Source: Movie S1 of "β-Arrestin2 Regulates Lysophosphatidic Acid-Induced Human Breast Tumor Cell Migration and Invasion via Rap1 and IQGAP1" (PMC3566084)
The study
The authors work with human breast cancer cell lines and ask how cells respond to lysophosphatidic acid (LPA), a lipid chemoattractant found in serum, and whether the small G protein Rap1A and the scaffold proteins β-arrestin2 and IQGAP1 have a part in cell migration and invasion.

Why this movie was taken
It is a scratch assay on MDA-MB-231 breast cancer cells. Cells were grown to confluence, serum-starved for 4 h, scratched with a sterile pipette tip and placed in serum-free medium with 10 µM LPA. Two panels are stacked: top, cells stably expressing a scrambled shRNA (control); bottom, cells stably expressing an shRNA against Rap1A. The images are greyscale transmitted light from an inverted microscope, with no fluorescent marker; the cell-free strip running top to bottom in each panel is the scratch. One image was taken every 10 min over 16 h. No clock or scale bar is seen in the first and last frames.

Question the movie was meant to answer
How do cells at the scratch behave over time in LPA, and does behaviour differ, or not, between control and Rap1A shRNA cells?

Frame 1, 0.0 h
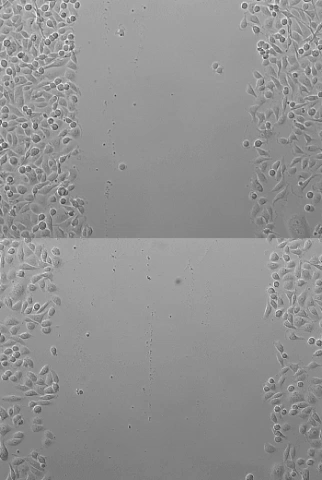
MDA-MB-231 cells are mesenchymal-like breast cancer cells that, from other work, lack E-cadherin and so tend to move as loosely connected individuals rather than as a tight sheet. LPA acts through G protein-coupled receptors that engage G proteins and β-arrestins; in this line it strongly activates Rho-ROCK contractility, yet LPA-driven migration was reported to need Rac and MAPK rather than Rho-ROCK [PMC3819718]. Rap1 promotes integrin activation and adhesion turnover, and IQGAP1 links such GTPases to actin. Depleting Rap1A therefore tests whether LPA-driven migration needs that adhesion control, though related Rap proteins could compensate.

The scratch has just given the border cells a free edge, and they have not yet invaded it: both gaps hold only debris and a few stranded rounded cells. Most cells are attached, polygonal or spindle-shaped, with many rounded ones among them, which could be mitotic, loosely attached or damaged. Some control border cells already have thin, flat margins facing the gap, perhaps early lamellipodia or simply their spread shape before wounding.

The cultures do not start equal. The control cells are more crowded, especially on the left, whereas the Rap1A shRNA cells are sparser beside a gap about a quarter wider. Edge advance will therefore be a fairer comparison than final closure.

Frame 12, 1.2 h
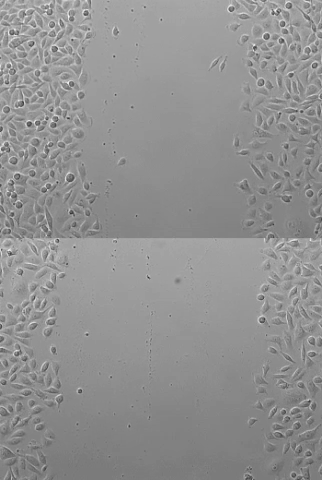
Border cells have begun to migrate into the gap, the control cells somewhat further than the Rap1A shRNA cells. Control cells on both sides spread broad, flat margins into the open space and their bodies follow, so the edges turn from fairly even to scalloped. LPA probably drives this through Rac-dependent actin protrusion, with the free edge giving it direction. Individual control cells at the sparser right border lead their neighbours, as expected of weakly coupled cells.

The Rap1A-depleted left border has scarcely moved. The right border has advanced modestly, nearly as far as the control right border, with one cell clearly ahead, so depletion has not abolished motility. An hour is too short to judge. One round depleted cell, lying in the gap near the lower right border, becomes lobed by about 0.75 h and then breaks into a cluster of small bodies, so it has died, perhaps from scratch damage or lack of serum.

The control cells stranded in the gap were alive: the rounded pair flattens into two parallel spindles, perhaps sisters after division or cells re-adhering after the scratch. Rounded clusters within the control right border also loosen, so many of those cells were probably only temporarily rounded.

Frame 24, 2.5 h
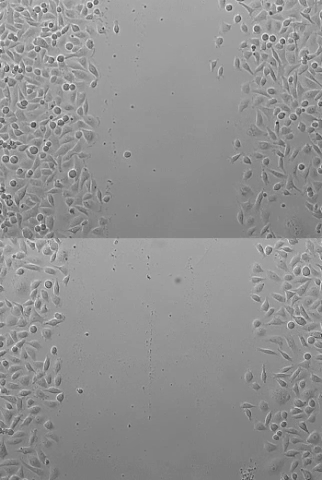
Both populations keep crawling into the gap, mostly as individuals, and the Rap1A-depleted right border has now advanced as far as the control right border, though the control left border has gone about twice that distance. Several depleted right-border cells elongate or lead their neighbours, and a once-rounded border cell is flattening as it moves outward. The Rap1A-depleted left border still gains very little. Two borders of the same line thus differ as much as the two lines do, which points to local density or scratch damage as well as any Rap1A effect.

Control left-border cells extend fan-like lamellipodia, but some fronts then narrow as the bodies elongate, probably cycles of Rac-driven protrusion and Rho-driven contraction. Lower down, cells pull ahead and reach the debris line.

The lone control cell in the gap rounds up and stays round, through mitotic entry or weakened adhesion; no division is seen. The stranded pair changes shape but travels little, so LPA alone has not given it a sustained direction.

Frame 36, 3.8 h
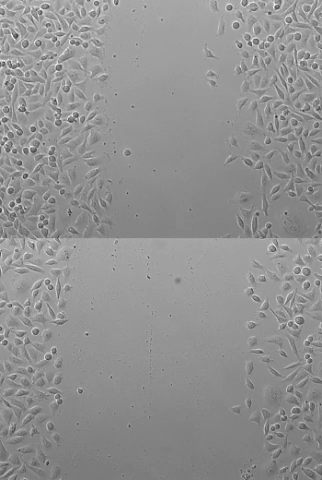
The cells keep creeping into the gap by repeated protrusion and contraction. Control left-border cells hold thin, fan-like fronts while their bodies edge forward, and one control cell at the upper right border has moved out to join the stranded pair. The Rap1A-depleted right border keeps pace with the control right border, with a pointed leader cell clearly ahead, while its left border again barely moves. The two borders of the depleted line still differ, which favours a local influence and means depletion does not block LPA-driven motility.

A stranded control cell near the upper left border crawls more than two cell diameters along the wound, rounding on the way, and reaches the edge of the field. It is motile but not guided across the gap. The lone control cell lower down spreads briefly to a triangular shape, then rounds up again without dividing, so unstable adhesion or excess Rho-driven contractility now explains its rounding better than mitosis. A large rounded cell behind the control left edge also flattens within about 20 minutes, with no division seen. A few control cells farther back become dark and lobed, perhaps blebbing or dying without serum.

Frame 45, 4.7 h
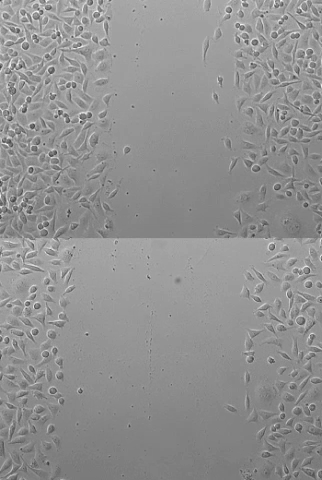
Net advance is slow in both lines because protrusion and rear contraction often fail to combine into sustained outward travel. Along the control left border, a broad lamellipodium collapses back to a compact body with little gain, probably as adhesions fail to hold or Rho-driven contraction overtakes Rac-driven spreading. Lower down, a control cell converts its protrusion into movement and slips past the debris line.

The stranded control pair separates, with one partner moving back toward the right border and ending small and lobed, while a nearby cell elongates parallel to the wound. A uniform LPA bath evidently stimulates motility without guiding every cell. The lone control cell changes outline but barely travels.

Rap1A-depleted cells still migrate: the right-border leader becomes a spindle and moves farther out, and upper left-border cells now extend into the gap, so that border is not uniformly stalled. Behind the control left edge, a large rounded cell gives way to two smaller touching ones, probably a division.

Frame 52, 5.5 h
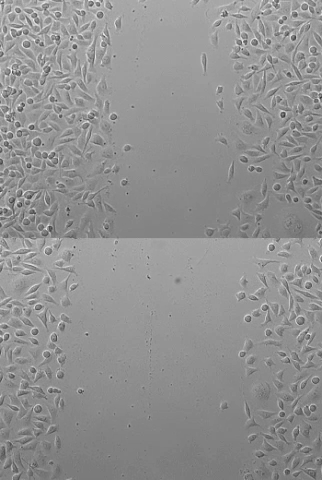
Border cells of both lines now struggle to stay spread once they move out, which suggests that adhesion to the scraped surface limits migration. The control left-border cell that slipped past the debris line first stretches, then contracts into a round body within about 20 minutes; a second control cell just above rounds up as it reaches that line, beside neighbours whose flat fronts stop near it. The scratch probably removed matrix along with cells, giving integrins less to hold against Rho-driven contraction, though mitotic rounding remains possible.

The Rap1A-depleted right-border leader likewise shortens and compacts after a small further advance, and other depleted cells protrude or round at that front. This behaviour is therefore shared, not specific to losing Rap1A. Motility continues: control cells step out at the upper left and lower right, while the depleted left border barely gains.

At the control right border, a long-rounded cell gives way to two smaller touching ones, probably a division, so mitosis explains some rounding.

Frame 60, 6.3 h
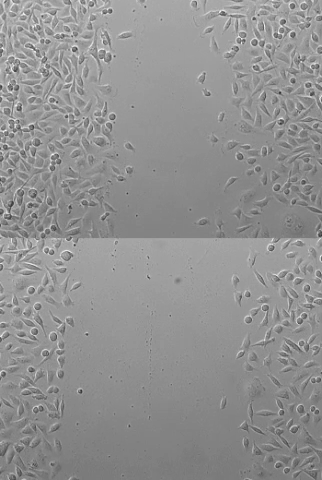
Rounding at the front proves reversible, so migration stalls and restarts. The control cell that had rounded past the debris line re-extends within about 20 minutes but then travels back toward the left border, while a neighbour crosses outward and compacts in its turn. The rounded cell above them spreads into a wedge. None of these cells divides, which favours weak adhesion against Rho-driven contraction. A larger round cell higher on the same line stays round throughout, so mitosis remains possible there.

Direction is also unsettled. At the upper left, a control cell turns from lying along the wound to pointing into it and moves out, but a stranded control spindle shortens and drifts along the gap. A small lobed control cell beside it crawls steadily outward, so it is not dying.

Rap1A-depleted right-border cells still advance modestly at the upper edge. Their leader re-elongates parallel to the wound without gaining ground. On the lower left border, depleted cells line up end to end along the wound in a straight file and do not cross it, as if the scratch had left a barrier or a poorly adhesive strip. One large depleted left-border cell rounds up, possibly entering mitosis.

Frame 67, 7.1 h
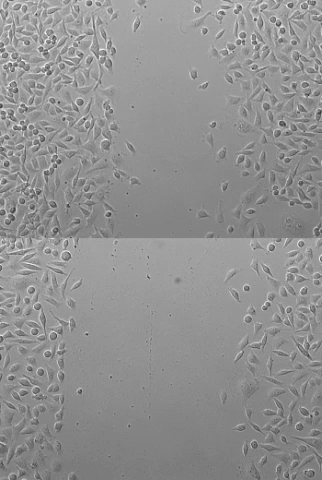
Control cells now gain ground mainly as individuals, and protrusion leads to travel in more of them, especially along the right border. The former stranded spindle and the small lobed cell beside it move deeper into the gap, and several cells below follow with differing shapes, one compact and others spread. At the lower left, the control cell that had compacted past the debris line re-extends, advances and puts out several protrusions. This again fits reversible contraction on weak adhesion. Its neighbour above stays nearly in place, and the upper-left leader turns along the wound instead of continuing across. A broad left-border cell spreads a wedge outward, then contracts to a round body within about 10–20 minutes. The cell that had stayed round on the debris line gives way to small touching cells by about 6.8 h, probably a division.

Rap1A-depleted cells still move: upper right-border cells edge outward and one lower down steps ahead. Their spindle-shaped leader barely advances, and the lower left-border cells remain in a straight file along the wound. A rounded right-border cell is replaced by two smaller touching ones, probably a division, so depletion does not evidently block proliferation.

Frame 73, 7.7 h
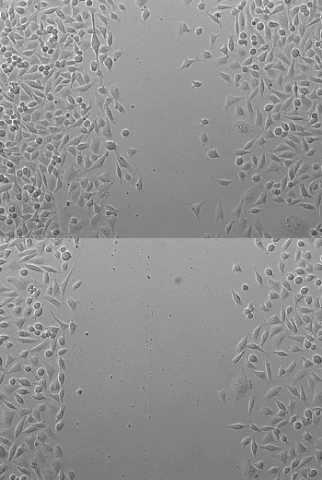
Control right-border cells now migrate more consistently into the gap than either Rap1A-depleted border. The small lobed cell, the former spindle beside it and several cells above and below them move outward, most without touching a neighbour, so LPA-stimulated motility here yields net travel cell by cell. One lower right-border migrant reaches a debris speck that had lain still on the substrate; from about 7.5 h the speck sits on the cell and moves with it, so the cell has picked it up, by uptake or surface attachment.

The control left border still loses spread shape as fast as it gains it. One cell extends a pointed front, leaves its neighbours and rounds within about 20 minutes. The spindle that had stayed in place rounds, then respreads as a wedge without dividing, and the cell past the debris line compacts and re-elongates along the wound. This again fits contractility outpacing weak adhesion. Behind this edge, a cell that stayed round splits into two touching daughters, so mitosis and reversible rounding coexist.

Among Rap1A-depleted cells, an upper right-border cell retracts and compacts, the leader gains nothing, and a lower one stretches outward; the left border barely moves. Small rounded clusters appear in both borders, perhaps divisions or blebbing. Sparser starting density may still contribute to the lag.

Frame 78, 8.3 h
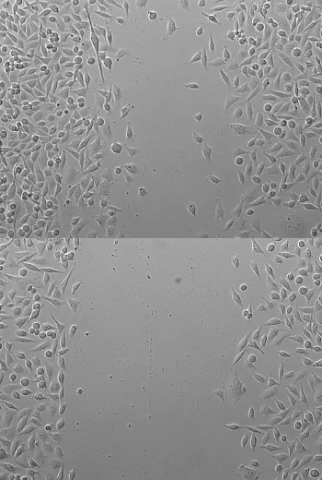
Control cells are now closing the gap through scattered individual migrants rather than a moving sheet. Near the upper edge, a right-border cell travels well outward, leaving a thin trailing process that probably marks slow rear release, while a cell from the opposite side rounds as it moves inward, so the two nearly meet. The small lobed cell and several below it also advance, some compacting as they go, so contraction can accompany travel here. The former spindle beside it spreads, then retracts toward the border.

At the control left border, the rounded cell re-elongates along the wound without dividing, again favouring reversible contraction. A large wedge-shaped cell pulls free of its neighbours and rounds, while another extends a fan-like lamellipodium. Higher up, one big cell is drawn out along the wound into a spindle many cell diameters long, so it is polarised parallel to the scratch rather than across it.

Among Rap1A-depleted cells, the lower right-border cell stretches outward but its leader gains little. On the left border, a tethered cell draws in its long process with no clear advance, and the large cell that had been round since about 6.3 h becomes a lobed cluster of touching cells, probably a division with blebbing. Motility and proliferation persist, but net travel lags.

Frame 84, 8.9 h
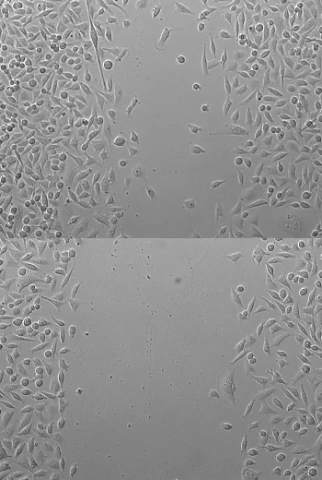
Control cells are still crossing the gap one by one, each on its own protrusion-contraction cycle, so the front becomes more scattered without moving as a unit. The upper migrant broadens its front and travels farther while its long trailing process stays attached, which supports slow rear release. Below it, one right-border migrant advances then rounds, another compacts nearly in place, and a third retreats toward the border as it rounds. The next two still edge outward.

At the control left border, the large rounded cell stretches for about 20 minutes, then compacts without dividing, as expected if contractility overtakes weak adhesion. The cell past the debris line elongates, rounds and re-extends with a thin tail. A large cell higher up stays round, possibly in mitosis.

Rap1A-depleted right-border cells remain motile: a large flat cell shifts outward, and a lower leader detaches its rear from neighbours but compacts with little gain. A round cell gives way to two touching ones, probably a division. The left border hardly moves.

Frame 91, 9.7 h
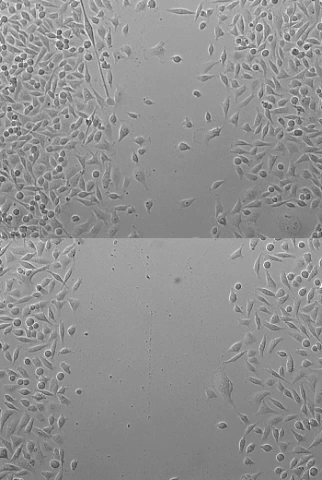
Mitosis and migration now run side by side in the control left border. The large cell suspected of being in mitosis stays round for most of the interval, lengthens, then within about 10 minutes gives way to a cluster of small lobed cells. This is probably division with blebbing, though fragmentation by cell death is possible. Nearby, a narrow-waisted body separates into two cells that both move outward, perhaps sisters finishing abscission. The large wedge-shaped cell instead spreads, draws out a tail and becomes a spindle without dividing, so its earlier rounding was contractile.

At the control right border, a flat cell with a long outward process broadens it into a thin curved lamella, then its body follows: protrusion, adhesion and contraction working in sequence. The upper migrant loses its long trailing process, consistent with rear release, but becomes multipolar and gains little.

Rap1A-depleted cells keep changing shape, and the lower right-border leaders edge outward, but the left border barely moves. Depletion has not stopped motility, but net advance still lags.

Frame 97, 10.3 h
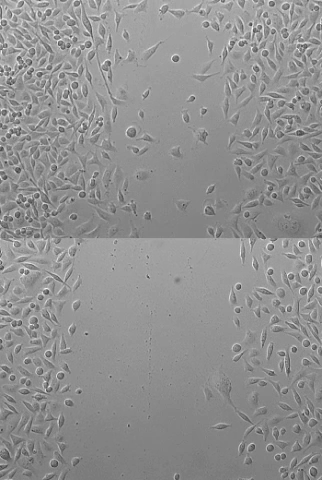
Migration and division continue side by side, and several rounding events now look mitotic. At the control left border, the lobed cluster from the suspected division settles into two rounded touching cells, favouring division with blebbing over fragmentation. Behind the edge, a cell that stays round gives way to two small touching ones within about 10 minutes. A large pear-shaped migrant rounds up over about 20 minutes and stays round, while another mid-gap control cell becomes spherical and remains so. Both may be entering mitosis, though neither divides yet.

Control right-border cells keep converting protrusion into travel: the cell with the curved lamella draws it in as its body moves forward, and a neighbour spreads while advancing. The multipolar upper migrant becomes a single elongated body, probably by re-polarising, with little displacement.

Rap1A-depleted cells still polarise and divide. A compact right-border leader stretches into a spindle pointing into the gap but barely travels, and lower down a round cell becomes two. One depleted cell rounds up in the middle of the gap at the very edge of the field; it came from outside the field, so its distance from its own border is unknown. Otherwise border cells on each side round up and net advance still lags.

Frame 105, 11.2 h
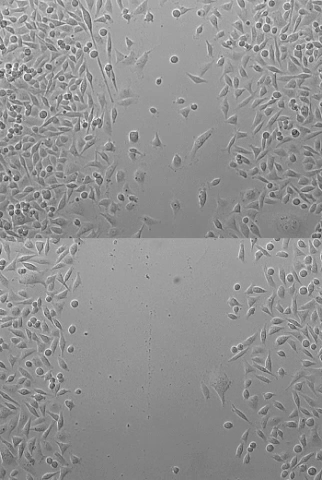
Control migrants from opposite borders are now converging in the upper gap, with protrusion-contraction cycles still yielding uneven travel. Two small left-side cells move steadily outward while becoming more compact, so a broad lamellipodium is not needed throughout. Three right-side cells approach them. Lower down, a multipolar cell spreads and re-polarises into a large spindle lying obliquely along the wound, gaining length more than distance. A neighbour nearer the left border rounds, then respreads as a triangle without dividing.

The large migrant suspected of entering mitosis at 10.3 h loses its spherical shape within about 20 minutes and becomes box-like without dividing, so contractile rounding now seems likelier. The other mid-gap sphere stays round and undivided, leaving mitosis or poor adhesion possible.

Rap1A-depleted cells remain active but gain little: the right-border spindle compacts and slips back, several left-border cells round up, and the large flat cell frees its tail from a neighbour without advancing. Rear release alone therefore does not ensure travel.

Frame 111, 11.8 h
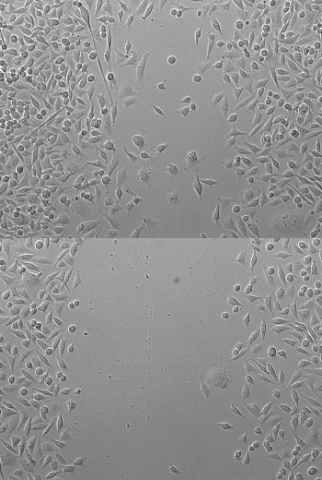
Control migrants keep re-polarising, and contraction gives some of them travel but only a change of shape in others. The large oblique spindle draws in its border-facing end within about 20 minutes and ends compact and deeper in the gap, as expected if rear release lets contraction pull the body forward. The box-like cell respreads with a ruffled margin and does not divide, which further supports contractile rounding. Below it, two touching cells separate and one moves outward; a rounded small cell stretches into a spindle. In contrast, an upper right-border spindle rounds nearly in place. The three upper right-side cells stay clustered, and the mid-gap sphere remains undivided.

Rap1A-depleted cells still divide and reshape: a left-border sphere gives way to two touching cells within about 10 minutes. The large flat cell retracts its tail into a disc, losing polarity without advancing. A round lower right-border cell becomes a spindle pointing into the gap, and a small rounded cell edges outward above it, but net advance remains small.

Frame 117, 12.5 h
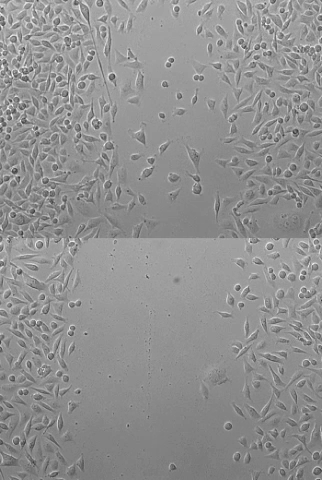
Two rounded control cells prove to be mitotic. The long-lived mid-gap sphere becomes two touching cells by 12.1 h, resolving its earlier ambiguity. The upper right-border spindle that had rounded also gives way to two cells within about 10 minutes, so its rounding was probably preparation for division rather than failed migration.

Control migrants meanwhile disperse and re-polarise. The upper right-side cluster separates into a round, a spindle-shaped and a spread cell, showing little lasting adhesion between them. The box-like cell becomes triangular, and lower down a ruffled compact cell draws out into a large spindle with a long process, probably as Rac-driven protrusion becomes focused. A nearby spindle shortens to a round cell with little travel.

Among Rap1A-depleted cells, a left-border sphere also becomes two touching cells, so division continues. The lower right-border spindle rounds within about 10 minutes and stays round, while a small round cell higher up elongates outward. Contraction or mitosis could explain the rounding; neither border gains much ground.

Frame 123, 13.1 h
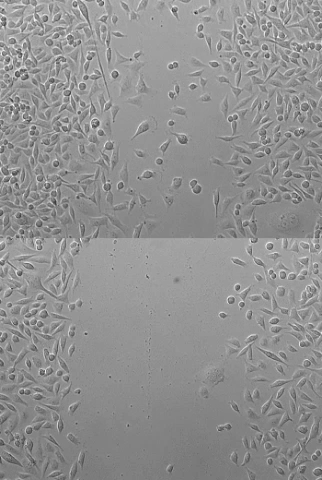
Control migrants now convert polarity into directed travel, and two of them show it differently. The triangular left-border cell becomes a teardrop, spreading a thin curved lamella into the gap and tapering to a tail behind, as expected if Rac-driven protrusion and Rho-driven contraction settle at opposite ends. The large spindle leaves the cells below, and its body steadily follows the long process toward the opposite border while shortening into a compact cell, so that process served as a leading extension. Below it, two neighbours that had already been in contact both become round, one of them much the larger, so this touching pair is not a new division; the larger may be entering mitosis. One left-border spindle rounds and stays round.

Among Rap1A-depleted cells, the lower right-border sphere becomes two touching cells by 13.1 h, so its rounding was probably mitotic, resolving the earlier doubt. Other right-border cells compact or round, including the one beside the large flat cell, and neither border gains appreciable ground. Depleted cells still divide and reshape, but with little net travel.

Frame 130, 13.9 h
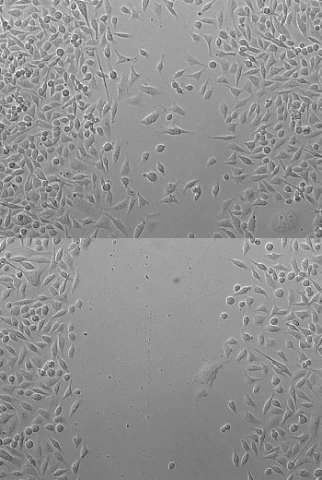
Control migrants switch to a spread, polarised state, and new daughters rejoin the migration. The two cells from the upper mitosis separate by 13.5 h and become spindles by 13.9 h. The teardrop-shaped cell pulls in its tail within about 10 minutes while keeping its curved lamella, then re-elongates behind it and edges outward, consistent with contractile rear release behind a persistent Rac-driven front. A triangular left-border cell nearby becomes a spindle pointing across the gap. The compact control migrant again stretches into a long spindle but hardly travels. Lower down, the larger cell of the round touching pair becomes lobed at 13.7 h while its neighbour spreads away, probably a division with blebbing.

Just behind the control left edge, a large cell that had been round and lobed since about 11.8 h breaks up into a cluster of small round bodies that has not respread. Death, perhaps after a stalled mitosis, seems likelier than division, though an abnormal mitosis remains possible.

The large Rap1A-depleted cell re-extends a process back toward its border, so it regains an axis that points away from the gap. Other depleted border cells change shape with little net travel.

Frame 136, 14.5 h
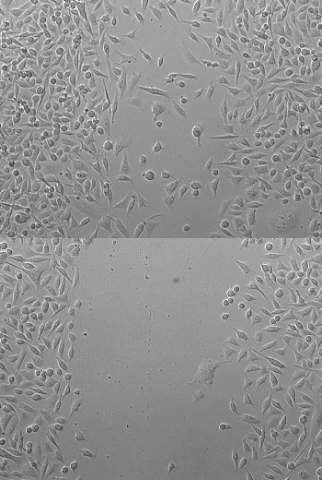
Control migrants keep changing axis, and several rounded cells in both lines complete mitosis. The long control spindle shortens within about 20–30 minutes and ends as a round body with a tail, shifted back toward the right border, so its contraction reversed its earlier course. The teardrop-shaped cell gives up its broad lamella, contracts to a wedge and then respreads into a fan-like, ruffled shape almost in place. Its triangular neighbour above lengthens instead into a long spindle pointing across the gap, with little gain. The lobed lower cell settles into two touching round cells, and round control cells at each border become touching pairs, probably divisions. The small bodies behind the left edge still do not respread, favouring death over abnormal mitosis.

Among Rap1A-depleted cells, two rounded right-border cells are replaced by four touching ones within about 10 minutes, probably two divisions, though a neighbour could contribute. The pairs born earlier at the left border have flattened and come apart, but stay where they divided. A lower left-border spindle turns from lying along the wound to pointing into it, and the large cell now also extends a thin process toward the gap. Depleted cells can thus polarise correctly, yet their bodies barely advance.

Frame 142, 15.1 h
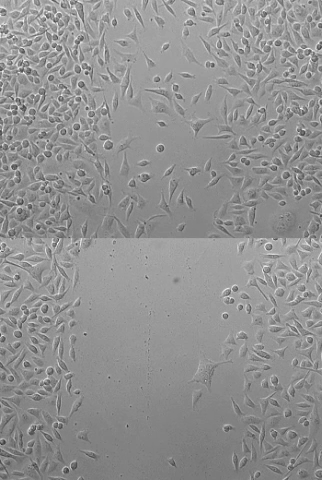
Contracted control migrants are regaining traction and spreading again, while at least one cell in the gap appears to prepare for division. The round body with a tail flattens from 14.7 h into a multipointed cell within about half an hour, so its contraction was a phase of migration, but several competing protrusions now leave it with little clear direction. The fan-like cell becomes broader and thinner without much travel. Lower in the gap, the round touching cells give way to separate spindles, probably daughters re-adhering and dispersing. A diamond-shaped neighbour instead becomes a sphere by 14.9 h and remains undivided, so mitosis is possible, as is contractile rounding. The very long process along the control left border, stretched there for hours, is now reduced to a short remnant, consistent with its slow release or breakage.

Among Rap1A-depleted cells, the large cell keeps opposing processes but barely moves, and the smaller cell below it tapers into a tail. The lone cell low in mid-gap rounds, then re-elongates within about 20–30 minutes, showing that reversible contraction persists. Both borders remain nearly stationary.

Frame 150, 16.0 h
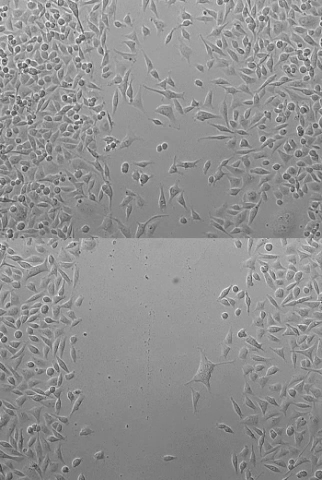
Mitosis and migration still overlap as the recording ends, and two ambiguous control cells resolve as divisions. The mid-gap sphere becomes a lobed cluster by 15.5 h and settles into two touching round cells by 16.0 h, so it was mitotic, with blebbing as it divided. The large round left-edge cell lengthens at 15.7 h and is lobed by 16.0 h, probably dividing the same way. A nearby spindle rounds by 15.7 h and starts to elongate, perhaps following them. The multipointed cell resolves its competing protrusions into one tapered axis, but ends slightly nearer the right border.

Rap1A-depleted cells still reshape: a round right-border cell becomes a spindle, and a lower left-border cell rounds while edging outward. The large cell keeps its opposing processes and barely moves.

Over 16 h, cells have come to cover roughly three quarters of the original control gap but under a third of the depleted one. The shortfall is greatest at the depleted left border; the right border kept advancing slowly. This fits Rap1A supporting productive LPA-driven migration, perhaps through adhesion control, although lower starting density, a wider gap and local scratch damage could contribute.

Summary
MDA-MB-231 cells cross a wound as loosely coupled individuals. From other work, LPA strongly activates Rho-ROCK in these cells, but their LPA-driven migration depends on Rac and MAPK rather than Rho-ROCK [PMC3819718], while Rap1 supports integrin adhesion. Net travel requires a front that holds and a rear that releases.

At 0.0 h both gaps were nearly empty. By 5.5 h both control borders and the Rap1A-depleted right border had advanced, while the depleted left border had gained little and its lower cells soon lay in a straight file along the wound. Many front cells spread, rounded and respread without dividing, probably because contraction overtook weak adhesion. From about 7 h control cells increasingly turned this cycle into travel, and by 8.9 h single migrants were scattered through the gap. By 12.5 h migrants from both sides occupied mid-gap, and divisions there added cells.

Depleted cells kept reshaping, polarising and dividing, but mostly stayed near their borders; the one in mid-gap entered from outside the field. At 16.0 h control cells covered about three quarters of their original gap without forming a sheet, depleted cells under a third.

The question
In LPA, control cells leave the border singly, change direction often and populate the gap. Rap1A shRNA cells still move and divide, but their net advance is smaller. The contrast is uneven: at 2.5 h the depleted right border matched the control right border. By 5.5 h it had gone about three quarters as far, and by 8.9 h about 60%, whereas the depleted left border reached only about a third of the control left at both times.

The movie answers partly. It clearly shows different behaviour, supporting a role for Rap1A in productive migration, but not its mechanism. The depleted culture began sparser with a gap about a quarter wider (0.0 h), its two borders differed, and division helped fill the control gap. One field per line, with no LPA-free condition, rescue or second shRNA, cannot separate these causes or show LPA dependence.

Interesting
1. Very large cells occur in both lines. A flat granular control one, behind the right border, hardly moves; a depleted one leaves its border by 8.9 h and has long opposing processes at 16.0 h. Another control cell draws a process out along the left border, making it about nine rounded-cell diameters long by 8.9 h. They may be polyploid or senescent. Their size is certain, their identity a guess. DNA staining and β-galactosidase, with tracking, would test this.

2. Front cells round and respread without dividing, whereas other round cells divide. Contraction exceeding adhesion on scraped plastic is plausible, and the straight file of depleted cells at one border hints at a local substrate barrier; reversibility is certain, its cause moderately likely. Fresh matrix coating, low-dose ROCK inhibition and a mitotic reporter would test it.

3. Migrating control cells pick up debris. One speck stays fixed until a cell reaches it at about 7.5 h, then travels with that cell for hours, and debris thins where control cells pass but persists in the uncrossed depleted gap. Carriage is clear; engulfment rather than surface attachment is likely but unproven. Labelled beads, imaged with a membrane marker and uptake inhibitors, would distinguish these.

